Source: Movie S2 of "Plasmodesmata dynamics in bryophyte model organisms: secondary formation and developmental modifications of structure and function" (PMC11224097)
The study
The authors examine plasmodesmata, the narrow channels that connect neighbouring plant cells, in developing tissues of a hornwort, a moss and a liverwort. They use electron microscopy for structure and, in the moss Physcomitrium patens, fluorescence redistribution after photobleaching (FRAP) for cell-to-cell transport.

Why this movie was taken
It is one of the FRAP experiments, which compare tracers of different sizes and phyllids (moss leaves) of different ages. Here a young phyllid of a P. patens marker strain constitutively expressing mCherry (red, 26.7 kDa) was dissected, embedded in agarose, left overnight to recover and imaged by confocal microscopy. The white arrow marks the small juvenile target cell. This cell and parts of the adjacent cells were bleached with the laser for 11 frames (about 7 s). Single panel; the label reads "pre bleach" at first, then a clock in min:s up to 14:31. The interval between images is not stated, and many video frames are repeats. Scale bar 15.2 µm.

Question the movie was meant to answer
Does mCherry fluorescence change in the bleached target cell and its neighbours after bleaching, and if so where and when?

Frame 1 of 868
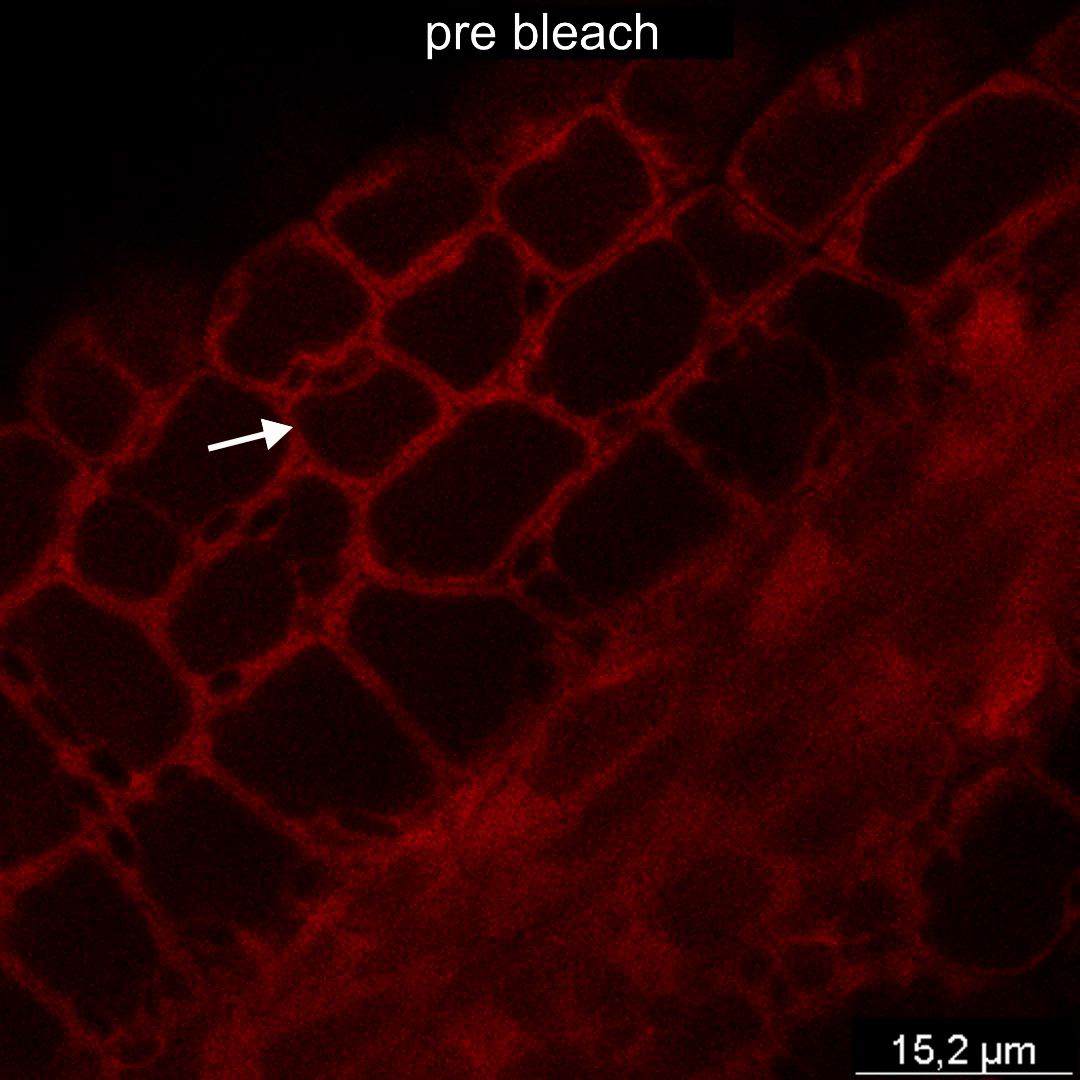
Each cell of this young phyllid holds free mCherry in a thin layer of cytosol pressed against its wall by a large central vacuole. The protein therefore outlines the cells and leaves their interiors dark, and the small dark ovals within the cytosol are probably chloroplasts, which exclude it. The bright strips between cells are two cytosolic layers with a wall between them that is barely resolved here. Toward the inner tissue the signal broadens into a diffuse sheet, probably because the optical plane grazes the peripheral cytoplasm there.

Plasmodesmata, far too narrow to see at this resolution, cross those walls and join neighbouring cytosols. In other plants, soluble proteins of about this size can diffuse through them when the channels are wide enough, often more readily in young tissue. Bleaching will destroy fluorescence in the arrowed juvenile cell and parts of its neighbours. Unbleached mCherry within a partly bleached neighbour can spread quickly through its own cytosol, but the target, if wholly bleached, must import it across walls or make and mature new protein, which is slower.

Before bleaching, the target's cytosol is about as bright as its neighbours', with no visible step at their shared walls. That even baseline fits constitutive expression and does not by itself demonstrate exchange.

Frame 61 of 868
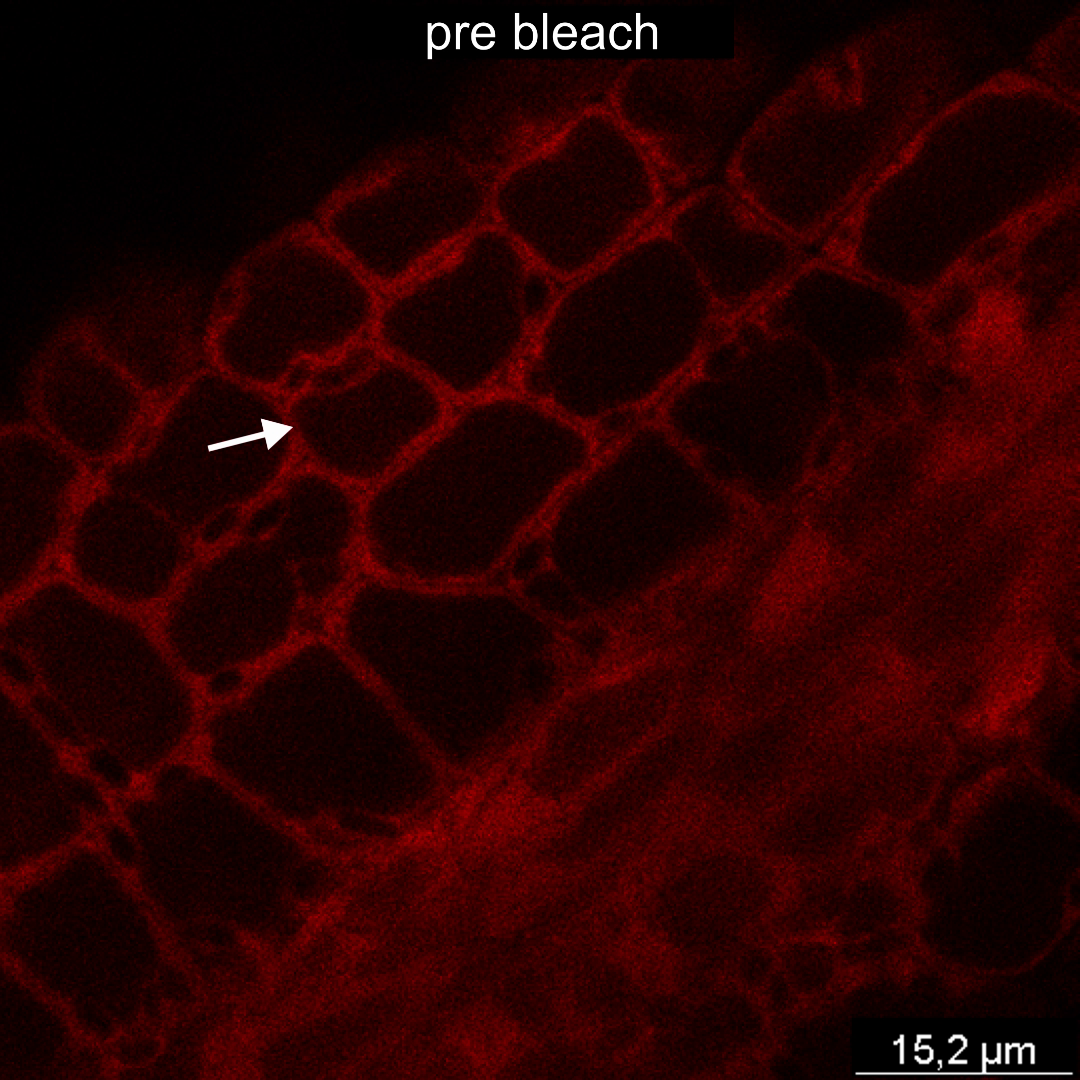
The phyllid is still seen at one moment before the bleach. This whole stretch repeats a single image, so the target's cytosolic rim, the vacuoles and the probable chloroplasts look unchanged because no time has passed. It therefore says nothing about how stable expression is or how slowly the organelles move.

Nor would a steady signal mean that the protein is still. If plasmodesmata let mCherry through, molecules would cross each wall equally in both directions between cells of similar concentration, and the exchange would be invisible. Bleaching should break that balance by leaving the target with few fluorescent molecules, so that any net entry from its neighbours can show. The even rim seen here is the reference for judging that loss and any recovery.

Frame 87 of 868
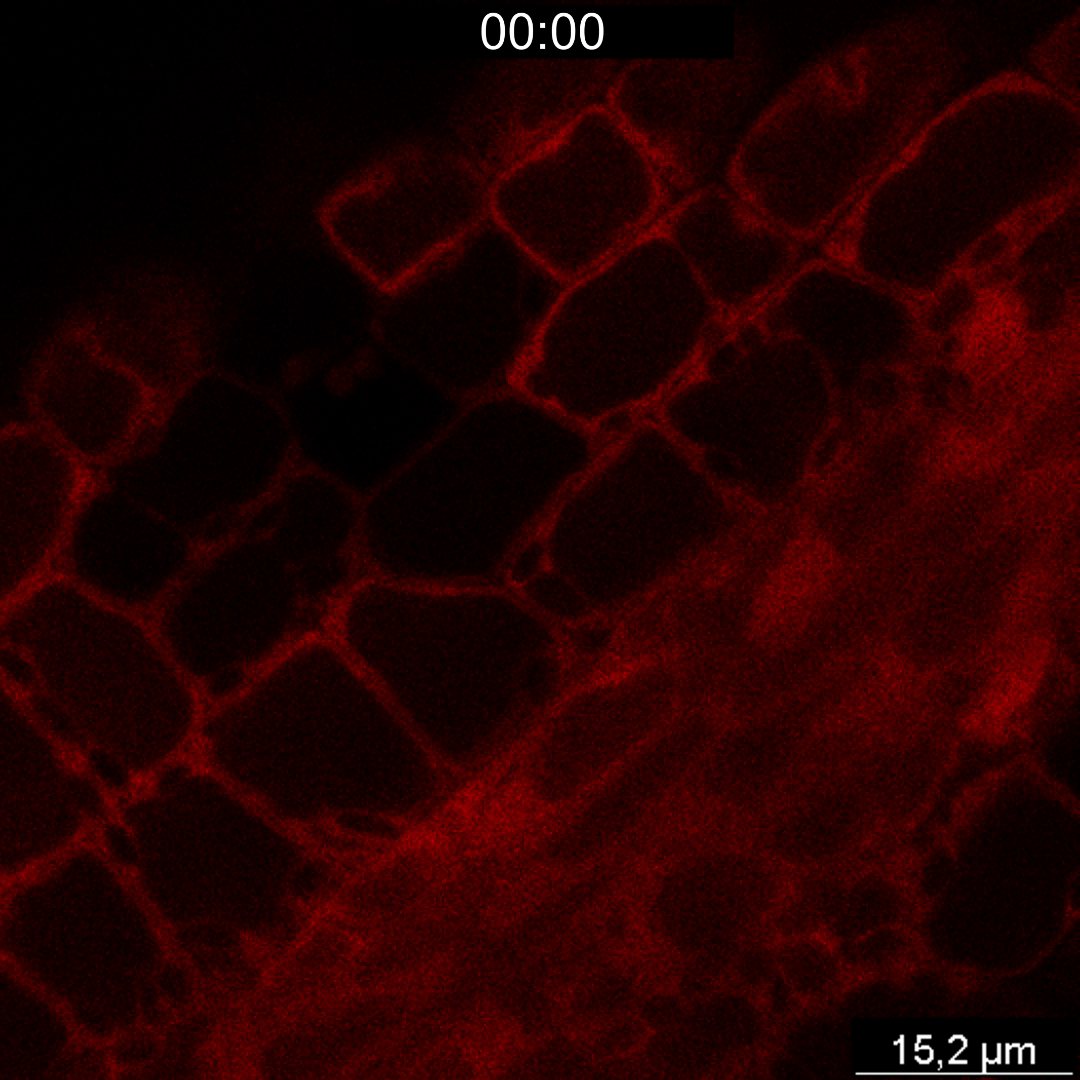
The bleach has removed nearly all visible mCherry fluorescence from the target and from the edge cell just outside it, setting up a steep gradient of fluorescent protein across their walls. The other adjoining cells keep a faint rim, roughly a quarter of its former brightness along the wall the target shares with its large inner neighbour. They are dimmed around most of their outlines although only parts of them were to be bleached, probably because mCherry kept circulating through the cytosol into the laser during those roughly 7 s. Some loss across plasmodesmata could also contribute, especially in dimmed cells farther from the target, but the exact bleached area is not shown.

The next cells out stay bright right up to their walls with dimmed neighbours, so crossing between cells is slower than mixing within one. Those borders now show cytosol on one side only, supporting the earlier two-layer reading. Small ovals at the target's outer edge still glow faintly against the dark cytosol. They may be organelles with some fluorescence of their own or protein that escaped the bleach. Chlorophyll alone explains them poorly, because other probable chloroplasts in this tissue stay darker. Either way, they should not be counted as mCherry recovery. The clock still reads 00:00, and no recovery is visible.

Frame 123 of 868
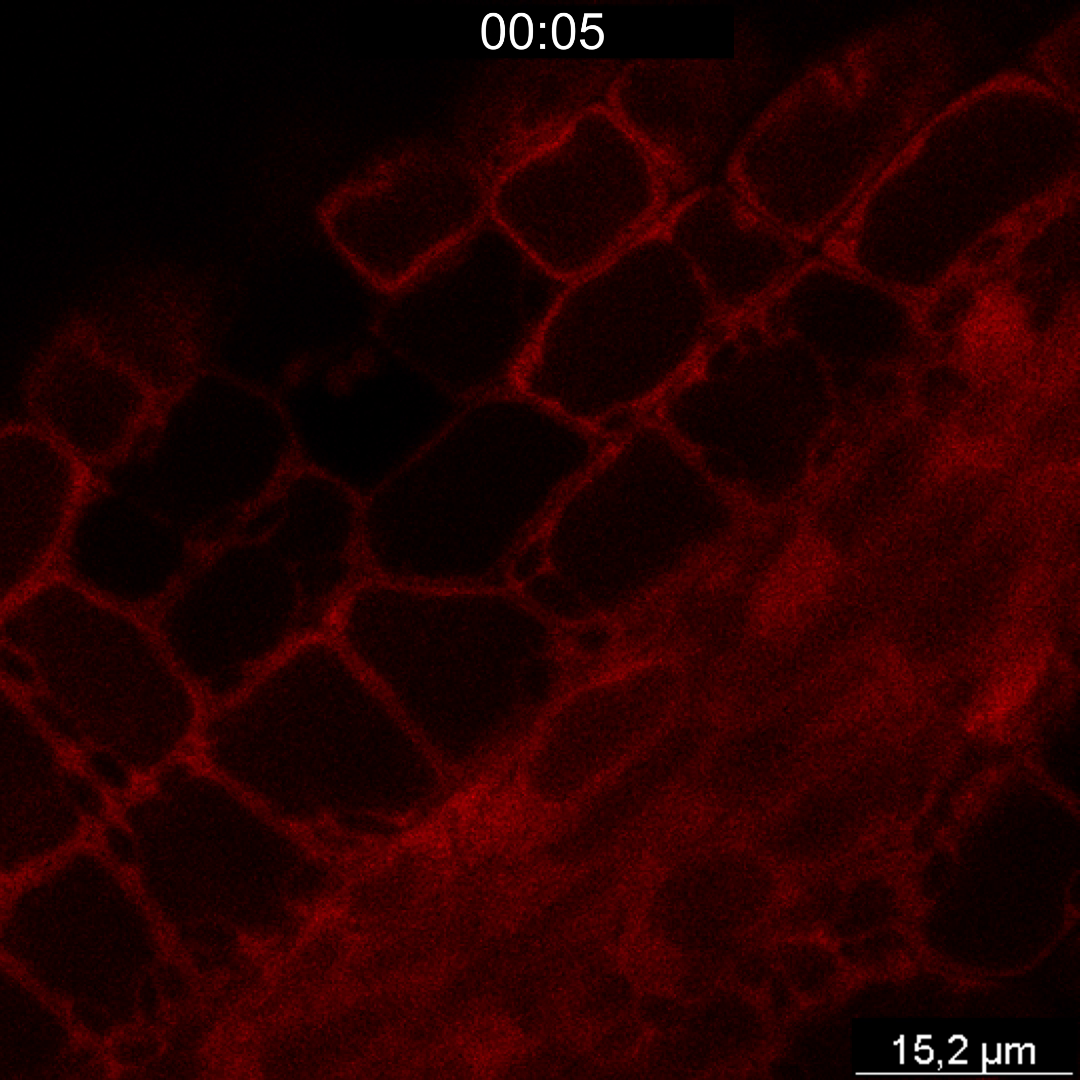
The partly bleached neighbours have evened out much of their remaining mCherry while the target stays almost empty. Their thin cytosol along the walls shared with the target brightens by about a quarter beside the large inner neighbour and somewhat more beside the cell below. Most of this gain is already there at 0:01, and little is added by 0:05. Unbleached protein spreading from the rest of each neighbour's own cytosol best explains such speed, without any crossing of walls. Some entry from brighter cells farther out could add to it.

The target's own rim shows no convincing return: its side of the inner walls and the edge cell outside it remain dark, and the faint ovals look nearly the same. The glow at shared walls therefore belongs mostly to the neighbours, whose single layer stands out while the target's layer is missing. The bright outer cells still keep their contrast with the dimmed ones, so 5 s is too short for plasmodesmata to level these differences, but says little about slower transport.

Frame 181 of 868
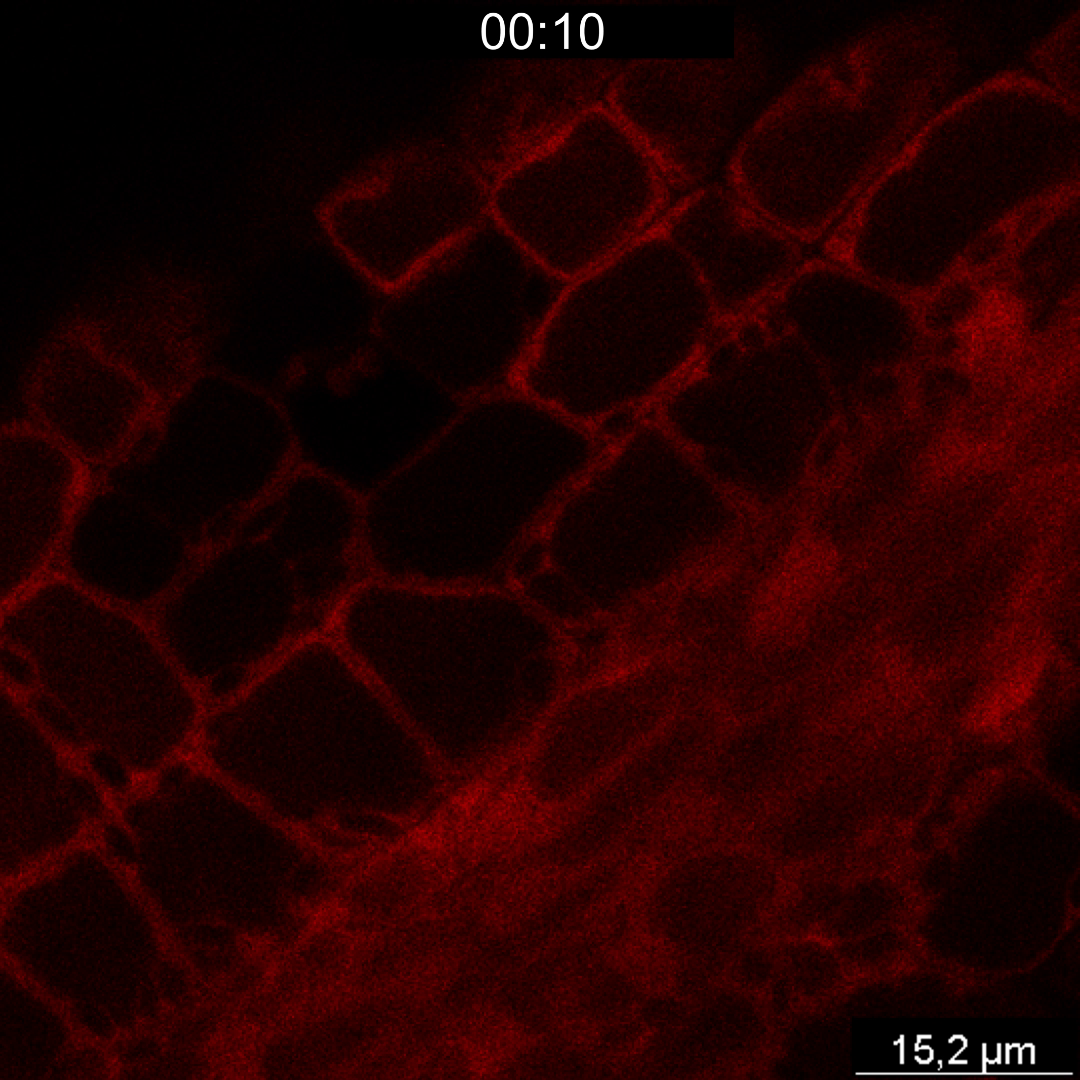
The target still holds almost no fluorescent mCherry at 10 s, and its steep gradient with the surrounding cells persists. Its interior is darker than the vacuoles of its dimmed neighbours, which keep a faint haze, either from cytosol above and below the optical plane or from some mCherry inside the vacuole. The target lacks that haze, so the bleach probably reached through most of its depth and left little unbleached protein of its own to flow back into view. Later recovery there would therefore more likely mean import or new synthesis.

The neighbours' cytosol shows no clear further gain. Their rims along the target stay faint but traceable, varying only within the noise, as expected if mixing inside each neighbour was largely finished within the first seconds and any slower supply across walls is still too small to see. The bright outer cells keep their contrast with them. The ovals at the target's outer edge may be very slightly brighter, but a 5 s step this small cannot show import.

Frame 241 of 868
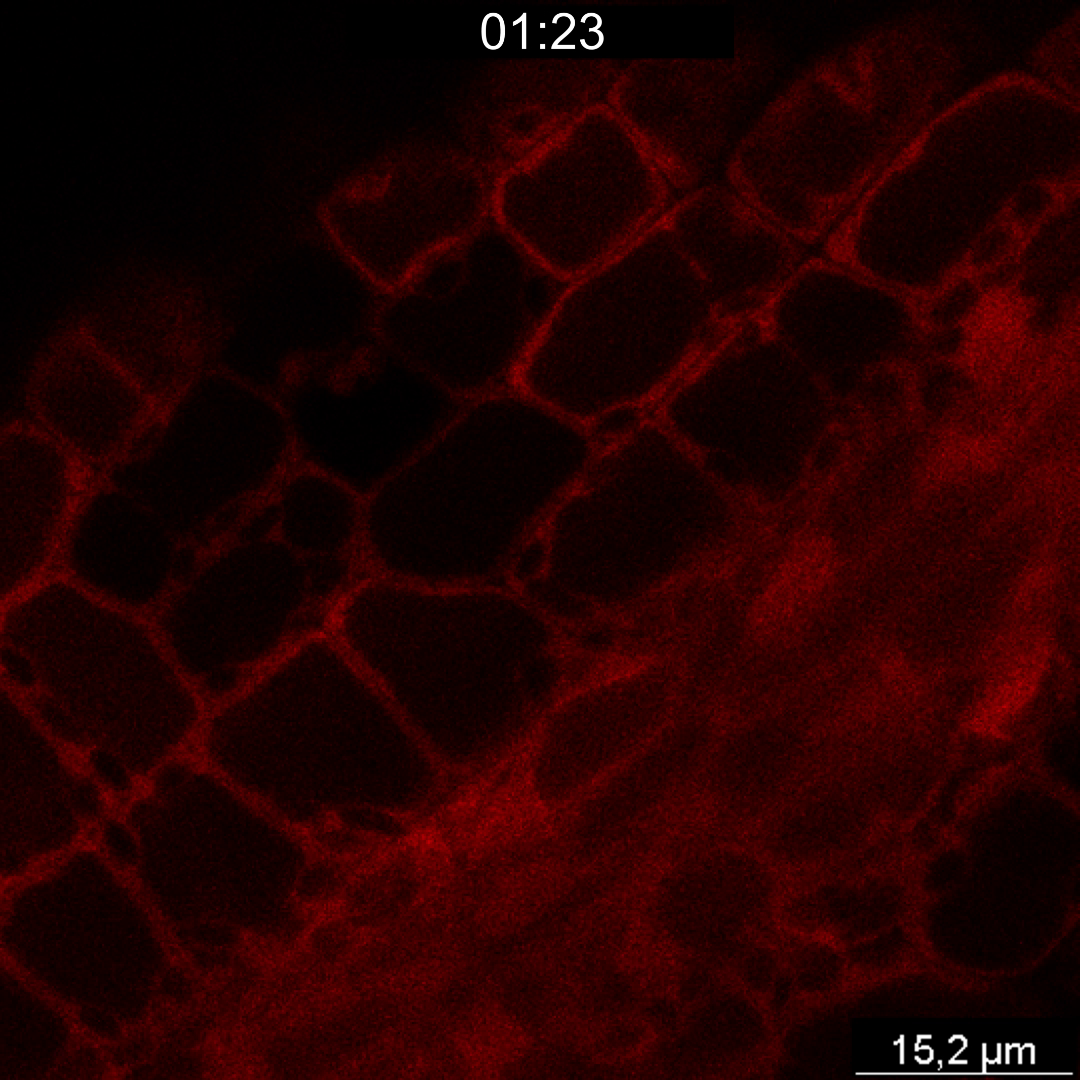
The target cell has probably begun to regain mCherry by 1:23. A faint second layer of cytosol is emerging on its side of the wall shared with the large inner neighbour, at roughly 15% of its pre-bleach brightness. The dark gaps between the ovals at its outer edge have also nearly doubled in brightness since 0:10, although edge-cell cytosol may share in that band. The gain is small, and most of the target still looks black because its vacuole fills the interior. More than a minute is ample for mixing within cells this small, so the steps that persist toward the brighter cells beyond point to the walls as the main barrier, with slow passage through plasmodesmata the likeliest source of the gain.

The cells' cytoplasm is rearranging meanwhile. Dark ovals, probably chloroplasts, have shifted or come into the optical plane in several cells. One now bulges into the neighbour between the target and a bright edge cell, ringed by faint cytosol that shows this neighbour retains some mCherry. A slight focal drift could contribute, and it also makes the weaker rim of that edge cell poor evidence that it is exporting protein.

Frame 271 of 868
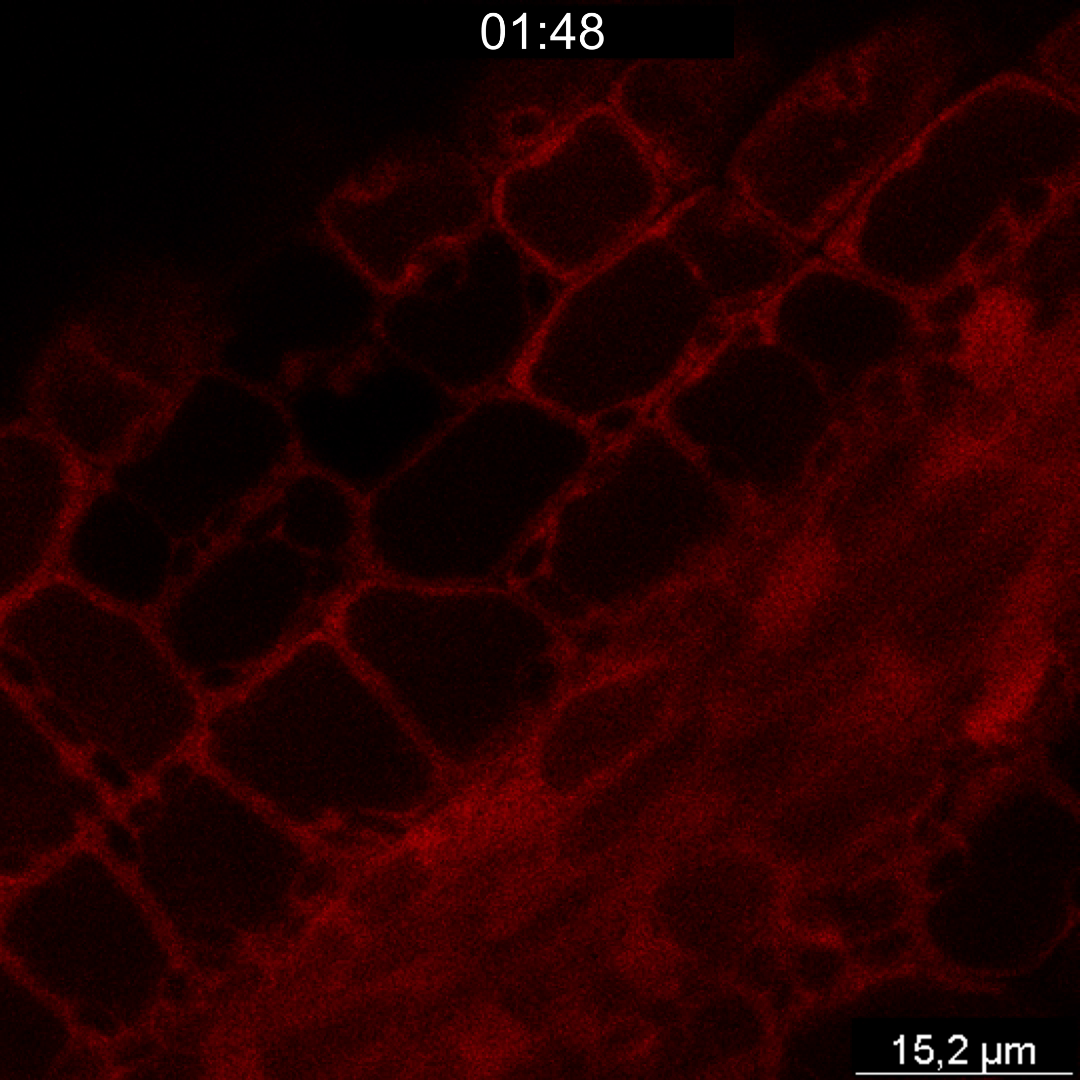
The target cell keeps its small mCherry gain at 1:48 but adds little over these 25 s. The second layer along its inner wall is still just separable from the neighbour's, and the band at its outer edge is about as bright as at 1:23. Most of the drop across its walls survives. The inner neighbour's own layer is a little stronger, so a slow supply from cells farther out may be reaching it too. The edge cell outside the target now shows a faint trace of outer border where it was dark, an early hint that it also regains mCherry, although spill from the blurred cell beside it could contribute.

Cytoplasm continues to rearrange in the dimmed neighbour beside the target. The cytosol around its bulging, probable chloroplast is now easier to trace, with a brighter patch near the wall shared with the bright edge cell. Fresh mCherry crossing there is possible, but a local brightening next to an organelle is more simply explained by cytosol gathering or shifting into the optical plane. Edge cells on the target's other side have blurred and dimmed, which suggests slight focal drift, so their loss is not evidence of export.

